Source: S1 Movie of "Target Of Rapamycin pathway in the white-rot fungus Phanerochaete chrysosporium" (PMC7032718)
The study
The authors examine the TOR signalling pathway in the wood-decaying basidiomycete Phanerochaete chrysosporium (homokaryotic strain RP78). They use rapamycin, a known inhibitor of TOR complex 1, to test the role of the pathway in conidia germination, hyphal growth and the secreted proteins, and search the genome for pathway components.

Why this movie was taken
It is the time-lapse of a disk diffusion test on solid medium (agar plate), complementing growth measurements in liquid culture. Whatman filter paper dots (the four pale round discs) were placed near growing mycelium. Three different amounts of rapamycin dissolved in DMSO (lowest 1 µg) were loaded on dots, and DMSO alone served as the control. The text available does not say which disc carries which dose or which is the control. It is a single view in ordinary colour imaging, with no fluorescent marker. No clock or scale bar is visible in the frames supplied; the frame interval, total duration and scale are not stated.

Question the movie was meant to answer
Does rapamycin diffusing from the paper discs affect the growth of the mycelium on solid medium, compared with DMSO alone, and does the amount matter?

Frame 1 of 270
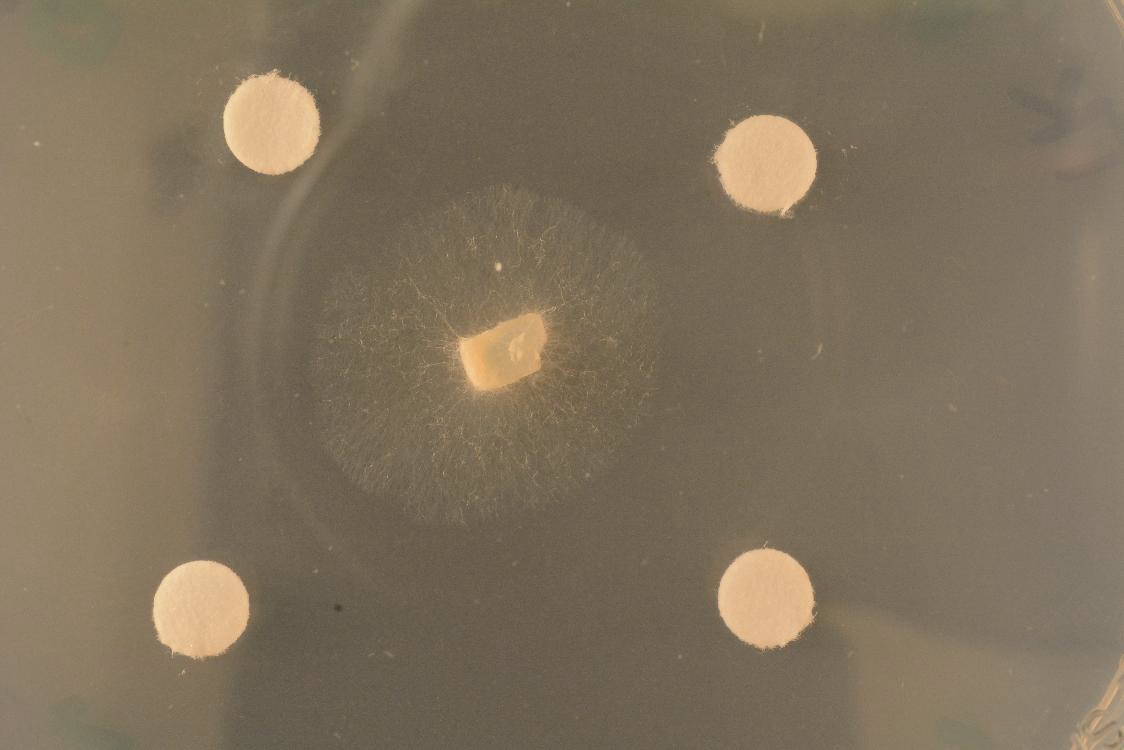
A young colony of *Phanerochaete chrysosporium* is spreading outward from an agar plug, its hyphae foraging across the plate before meeting any of the four paper discs. Each hypha lengthens only at its tip, where vesicles deliver membrane and wall-building enzymes, while the mycelium behind supplies cytoplasm and nutrients. Branching adds new tips, so the colony fills space as it widens. Here that gives a nearly circular, sparse mat of radiating filaments, visible because hyphae scatter light, with coarser strands around the plug and a thin, fine margin. The even outline suggests that no sector has yet been slowed.

In fungi generally, TOR complex 1 couples nutrient supply to protein synthesis and growth and restrains autophagy. Rapamycin bound to FKBP12 inhibits it. Drug diffusing from a disc should form a gradient in the agar, so sensitive tips should slow, or grow more thinly, where the local concentration is high enough, with larger doses acting farther out. The DMSO disc tests the effect of solvent and paper.

The discs are not equally distant from the plug, so order of arrival alone cannot rank doses; local slowing or a persistent clear zone would be better evidence. Whether drug has already reached the margin cannot be seen.

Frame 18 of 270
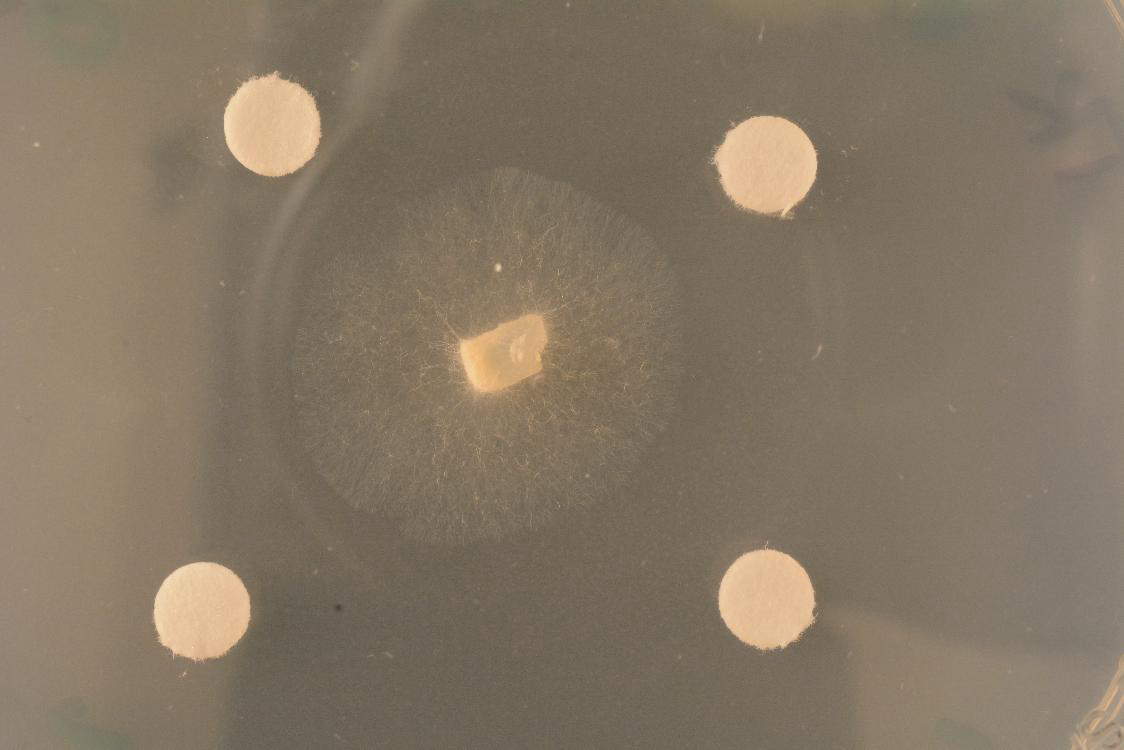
The mycelium keeps extending at its hyphal tips on all sides, widening its radius by roughly a tenth with no pause or burst. Fungal colonies typically advance steadily like this because a band of hyphae behind the margin supplies the tips, while older mycelium adds little to outward speed. The new rim is fine, radially aligned hyphae; the coarse strands by the plug have hardly changed, as expected if elongation is confined to tips.

The front has moved out by similar amounts toward all four discs and still has bare agar ahead of it, so there is no clear growth inhibition yet. TORC1 is probably still supporting growth at the margin, either because rapamycin there is too dilute or because its effect takes time to appear. The rim is fainter and slightly uneven toward one of the two nearer discs, but that was already hinted at in the first frame, so natural variation in branching or uneven lighting could explain it.

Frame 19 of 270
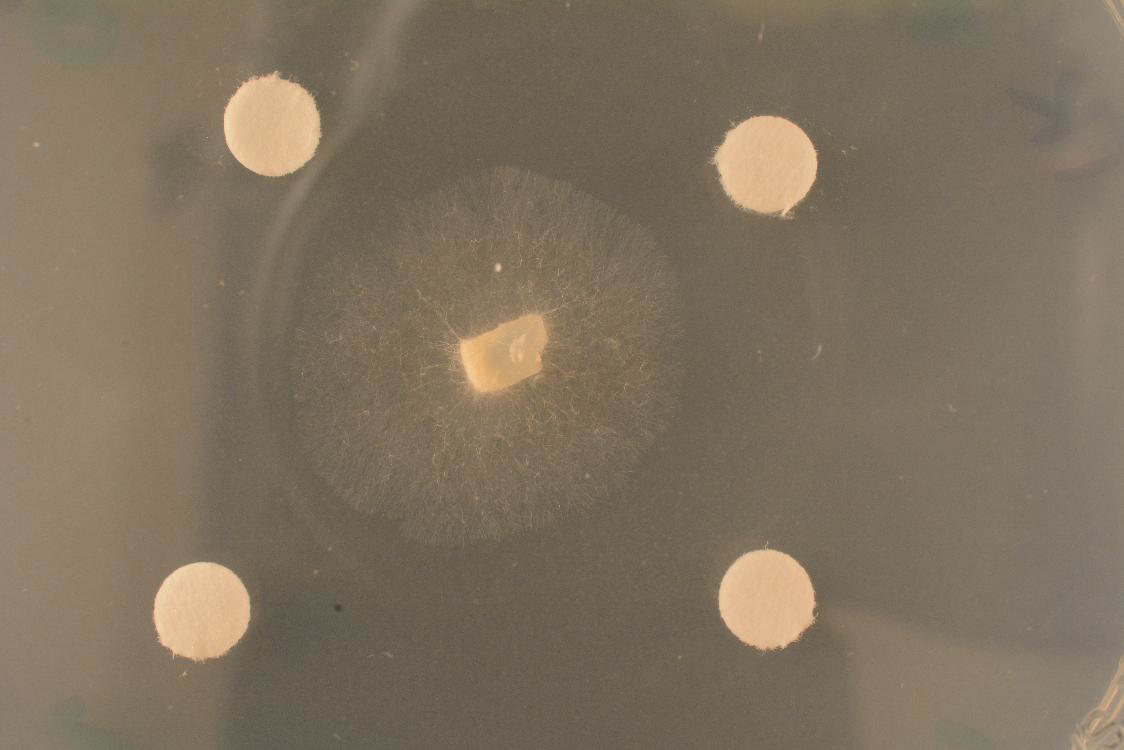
The colony did not visibly change over this single frame step. At the pace set so far, about a tenth of its radius in seventeen frames, the hyphal tips should gain well under one percent here. The margin facing each disc is where it was to within that limit, with the same fine radial hyphae and bare agar ahead. The mycelium looks slightly darker, but the bare agar darkens by the same amount, so this reflects lighting rather than a change in hyphal density or pigment.

The lack of visible movement therefore fits continued slow extension and cannot be read as growth arrest by rapamycin. Drug is probably still spreading through the agar from the loaded discs, but nothing at the margin yet shows TORC1 being inhibited. A dose effect would need one side of the colony to fall behind the others over many frames.

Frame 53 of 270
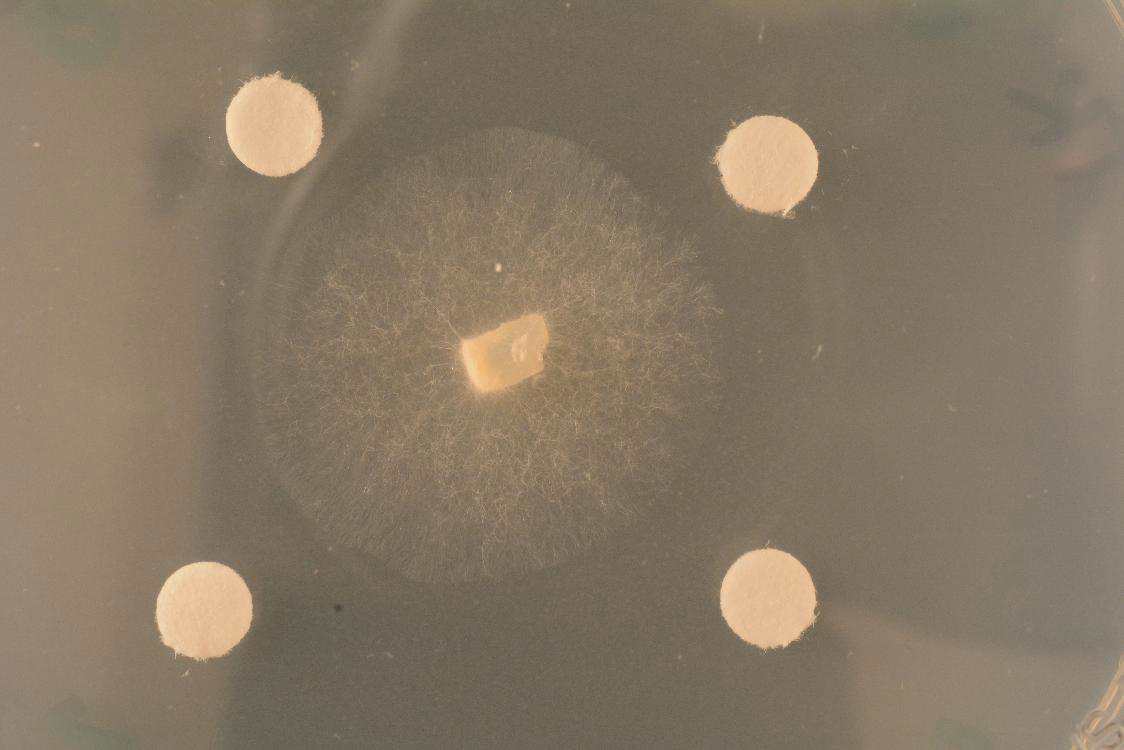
The colony keeps advancing through tip growth while the mycelium behind the front fills in. Most of the front gains about a fifth in radius over these 34 frames, close to the earlier pace. Tips heading toward the upper-right disc gain clearly less, roughly 10–17%, so extension there is already falling behind. That could be the first sign of rapamycin limiting TORC1 at the margin, although an early asymmetry in branching is not excluded; elsewhere TORC1 is probably not limiting.

Behind the front, a coarser, tangled network spreads outward over ground that held only fine radial hyphae. New branches, aerial hyphae or both probably build this layer, so the older mycelium is adding biomass even though it contributes little to outward speed. The network comes nearly to the edge on the side between the two more right-hand discs, including the lagging sector, but leaves a broader smooth rim elsewhere. Slower tips being caught up by the filling-in behind them would produce this, as would natural patchiness.

The margin is now less than a disc width from both upper discs. Toward the upper-left one it is faint but gains as much as the free sides, without flattening.

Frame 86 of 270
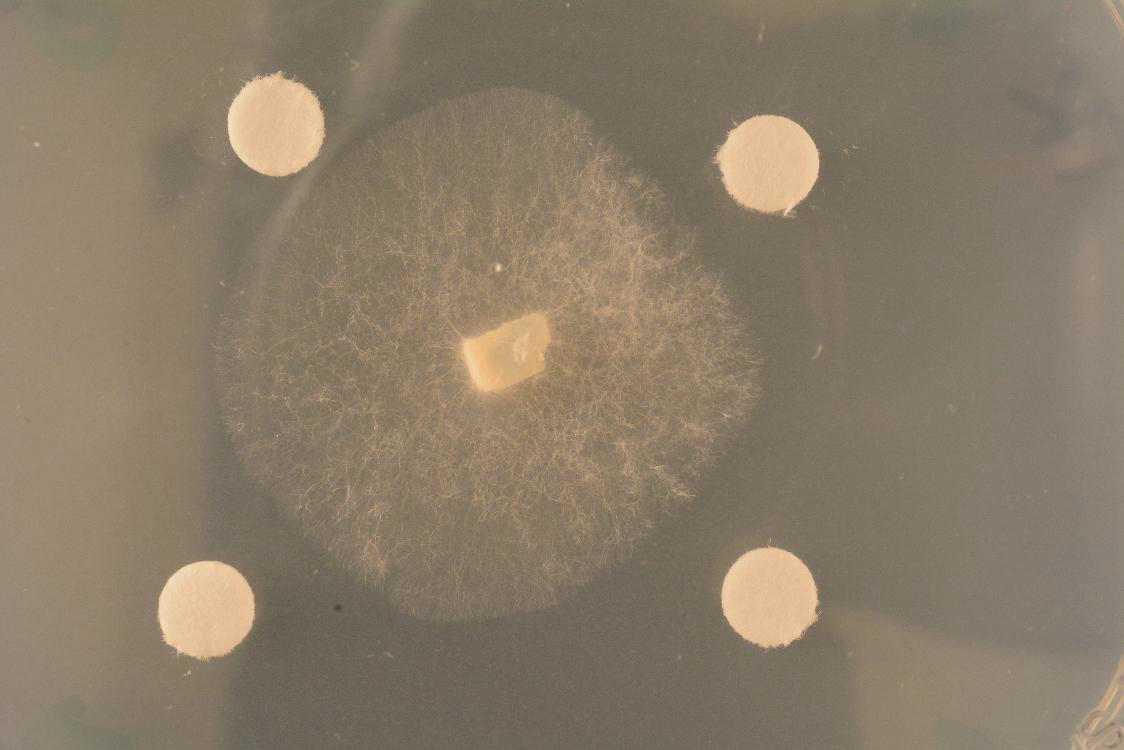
The hyphal tips have now lost their uniform pace: the colony slows toward three discs but keeps advancing between them, so the circle becomes angular. Tips heading into the gaps gain a bit under a fifth in radius. The front facing the upper-right disc, which lagged first, now gains only about 5%, most of it early in the interval. The fronts facing the two lower discs flatten later and to a similar degree, each slowing to about half the free pace.

This is the pattern expected if rapamycin diffusing ahead of each disc inhibits TORC1 and limits the protein and membrane synthesis that tips need. The upper-left disc is about as far from the plug as the upper-right one, yet the faint margin there stays rounded, advances as fast as the free sides and has come closer to the paper, making it the likeliest DMSO control. Paper or solvent alone would then not explain the slowing.

Behind the slowed upper-right front, the mycelium thickens into tufts, probably because branching continues while extension falters. In another fungus, Ustilaginoidea virens, rapamycin shrinks colonies yet gives hyphae more branches (PMC12028740), so a similar shift is plausible here.

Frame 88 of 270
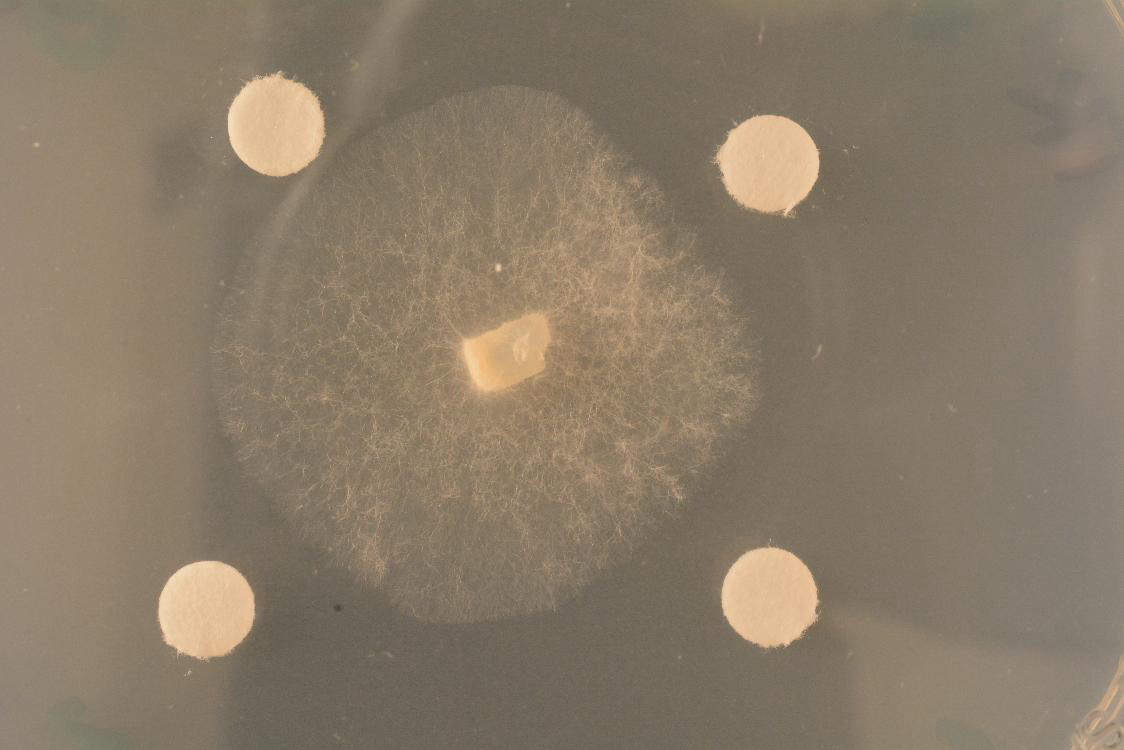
The colony's uneven growth persists over this short step. Hyphal tips in the gaps creep outward by roughly one percent of the radius, most noticeably at the top and bottom, while the fronts facing the upper-right and lower-right discs show no measurable advance. At the earlier pace, two frames should yield only about this much, so the gain in the gaps fits continued extension there. The lack of movement toward the discs agrees with the slowing already seen, but the step is too short to distinguish arrest from slow growth.

The stalled sides keep their dense, tufted mycelium and the bottom lobe keeps its fine, radial hyphae, so the contrast between restrained and freely extending tips is stable. Rapamycin probably still limits TORC1 locally rather than across the whole colony. Nothing here helps rank the doses or further tests the upper-left disc as the DMSO control.

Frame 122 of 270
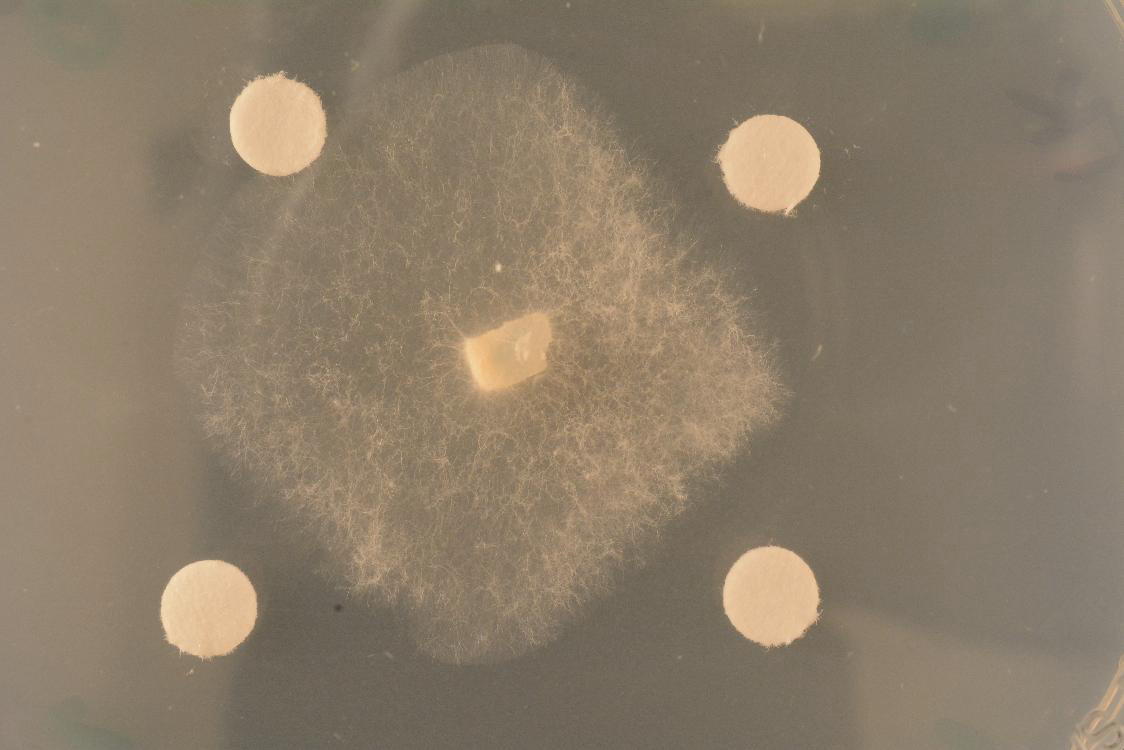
The colony is becoming a rough diamond because free and restrained tips keep diverging. Hyphae heading into the gaps extend at close to their earlier absolute pace, adding about 15% to the radius at top and bottom and slightly less at the sides. The fronts facing the upper-right and two lower discs advance only a little. Fine hyphae still fringe those edges, which suggests strong slowing rather than complete arrest.

The bottom lobe narrows as it lengthens, as expected if tips on its flanks enter more drug while those on its axis run between two diffusion fields. Mycelium thickens along the restrained sides, now clearly at lower left too, so branching or aerial growth probably continues despite poor extension. TORC1 inhibition may therefore limit outward growth more than local filling-in.

Toward the upper-left disc, faint hyphae appear to be at or very near the paper with no obvious clear zone, strengthening its case as the DMSO control. Clear zones elsewhere do not yet rank the doses.

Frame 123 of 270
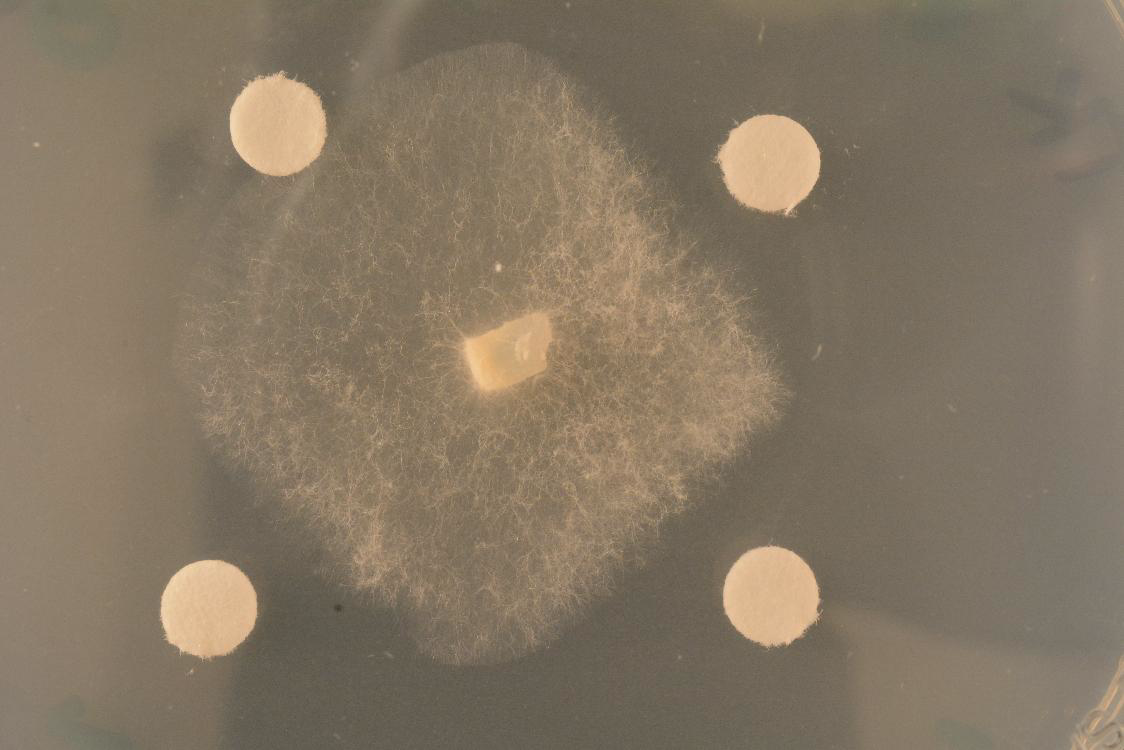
The colony did not visibly change over this single step. Free hyphal tips at the top and bottom lobes should gain only about half a percent of the radius per frame at their recent pace, and any advance here is at the limit of what can be seen. The fronts facing the upper-right and two lower discs stay where they were, still fringed with fine hyphae and still separated from the paper by bare agar.

The tufted mycelium at lower left keeps the same arrangement of strands, so the filling-in behind restrained fronts is also too slow to show in one frame. Its slight change in tone is shared by the bare agar and is not new biomass. This is consistent with continued local TORC1 inhibition but adds no evidence for it, and it neither ranks the doses nor further tests the upper-left disc as the DMSO control.

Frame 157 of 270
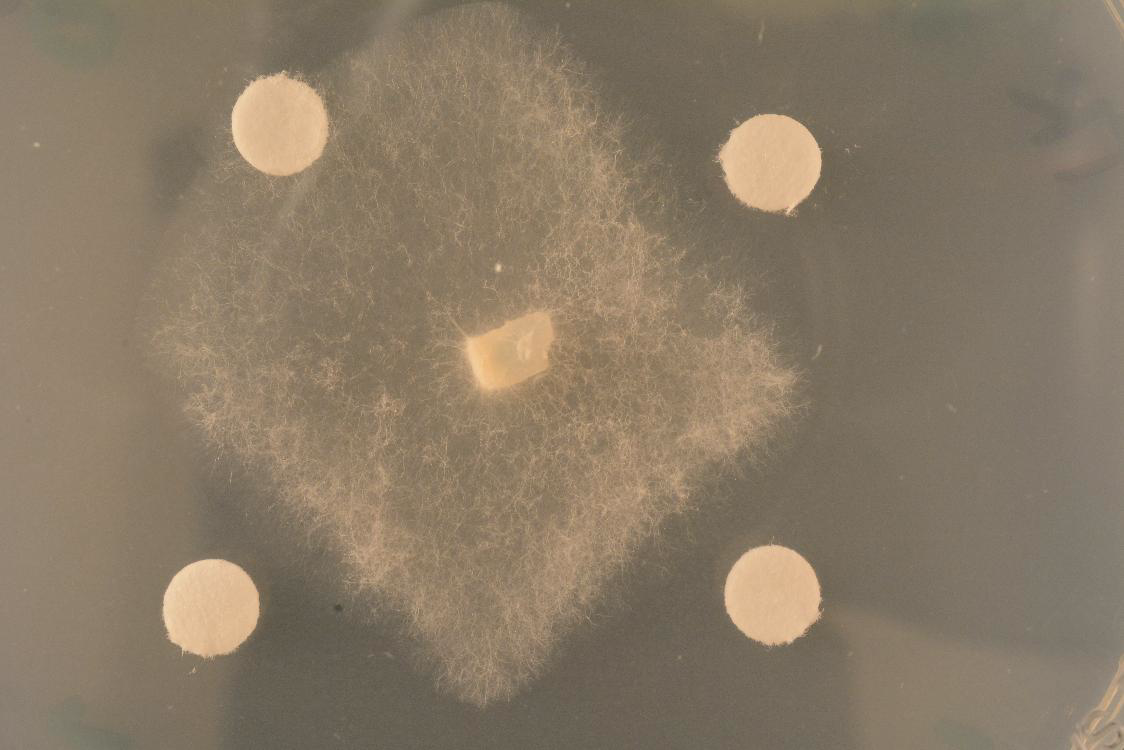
The colony is now sorting its tips by how much drug surrounds them. Hyphae at the top and bottom add about 13% to the radius, close to their earlier absolute pace, and those on the left about 12%, but the right corner gains only about half as much. That corner runs between two growth-restraining discs across a narrower gap than the bottom lobe does, so its tips have probably entered overlapping rapamycin fields.

The bottom lobe sharpens to a point as its flanks slow and its axis keeps extending. Former fine hyphae there are now overgrown by tufted mycelium, supporting continued branching or aerial growth despite restrained extension. Facing the upper-right disc, two things happen at once: sparse, faint hyphae creep beyond the dense edge, while some of the coarse tufts behind them thin out, so the dense edge steps back and turns ragged. Inhibition of extension there looks partial; falling drug concentration or adaptation could contribute. The thinning could be aerial hyphae collapsing or being recycled, which the movie cannot tell apart.

At the upper-left disc, mycelium borders the paper and passes along its inner side without a clear zone, further supporting DMSO alone.

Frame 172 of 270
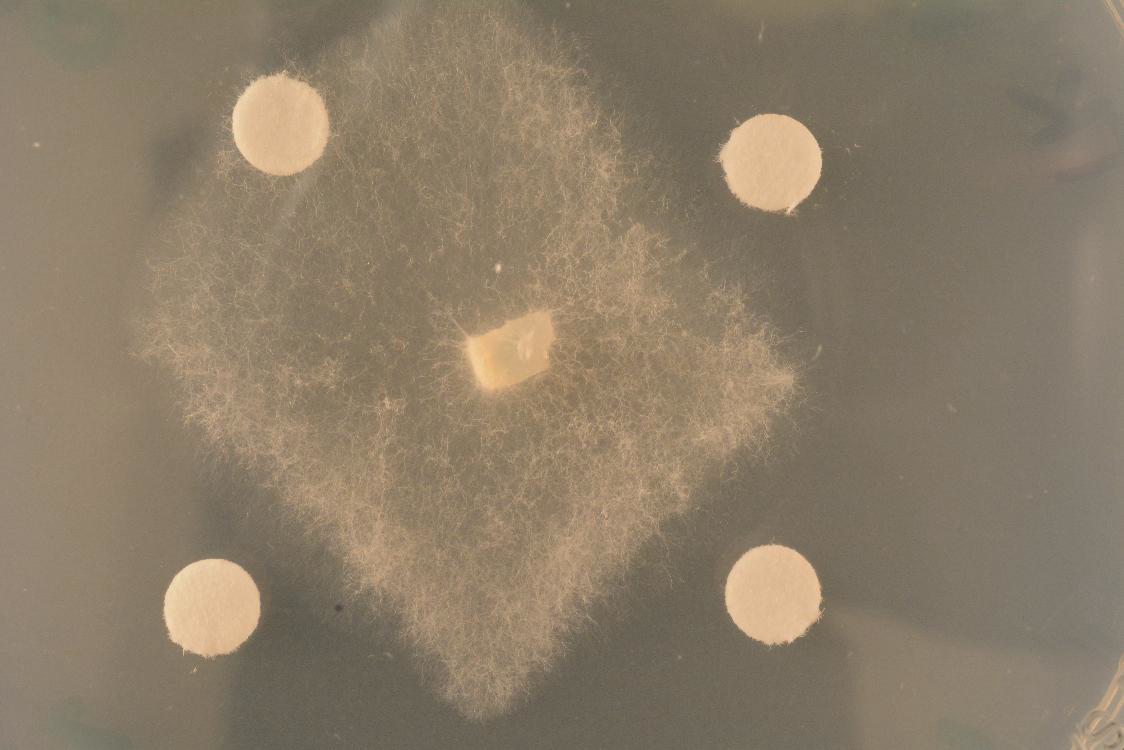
The colony is still extending where drug should be weakest, while its right corner only creeps. Hyphae at the bottom and left add roughly 4% to the radius, slightly below their recent pace. The right corner gains about 2%, near a third of the free speed, and some of the coarse mycelium just behind it thins, which supports overlapping rapamycin fields across that narrow gap. The top lobe has grown out of view, so its speed can no longer be followed.

Along the long edges facing the two lower discs, the dense mycelium holds its position, but sparse hyphae now push out beyond it. They advance by a tenth or more of a disc width here, faster than these fronts moved before, so restraint has partly relaxed for the foremost tips. Falling drug concentration, adaptation or escape by a few hyphae could each explain this. Toward the upper-right disc the faint hyphae persist but gain little.

Coarser mycelium fills in near the left margin and just below the upper-left disc, where hyphae continue around the paper. Both extension and thickening therefore proceed beside it, again fitting DMSO alone.

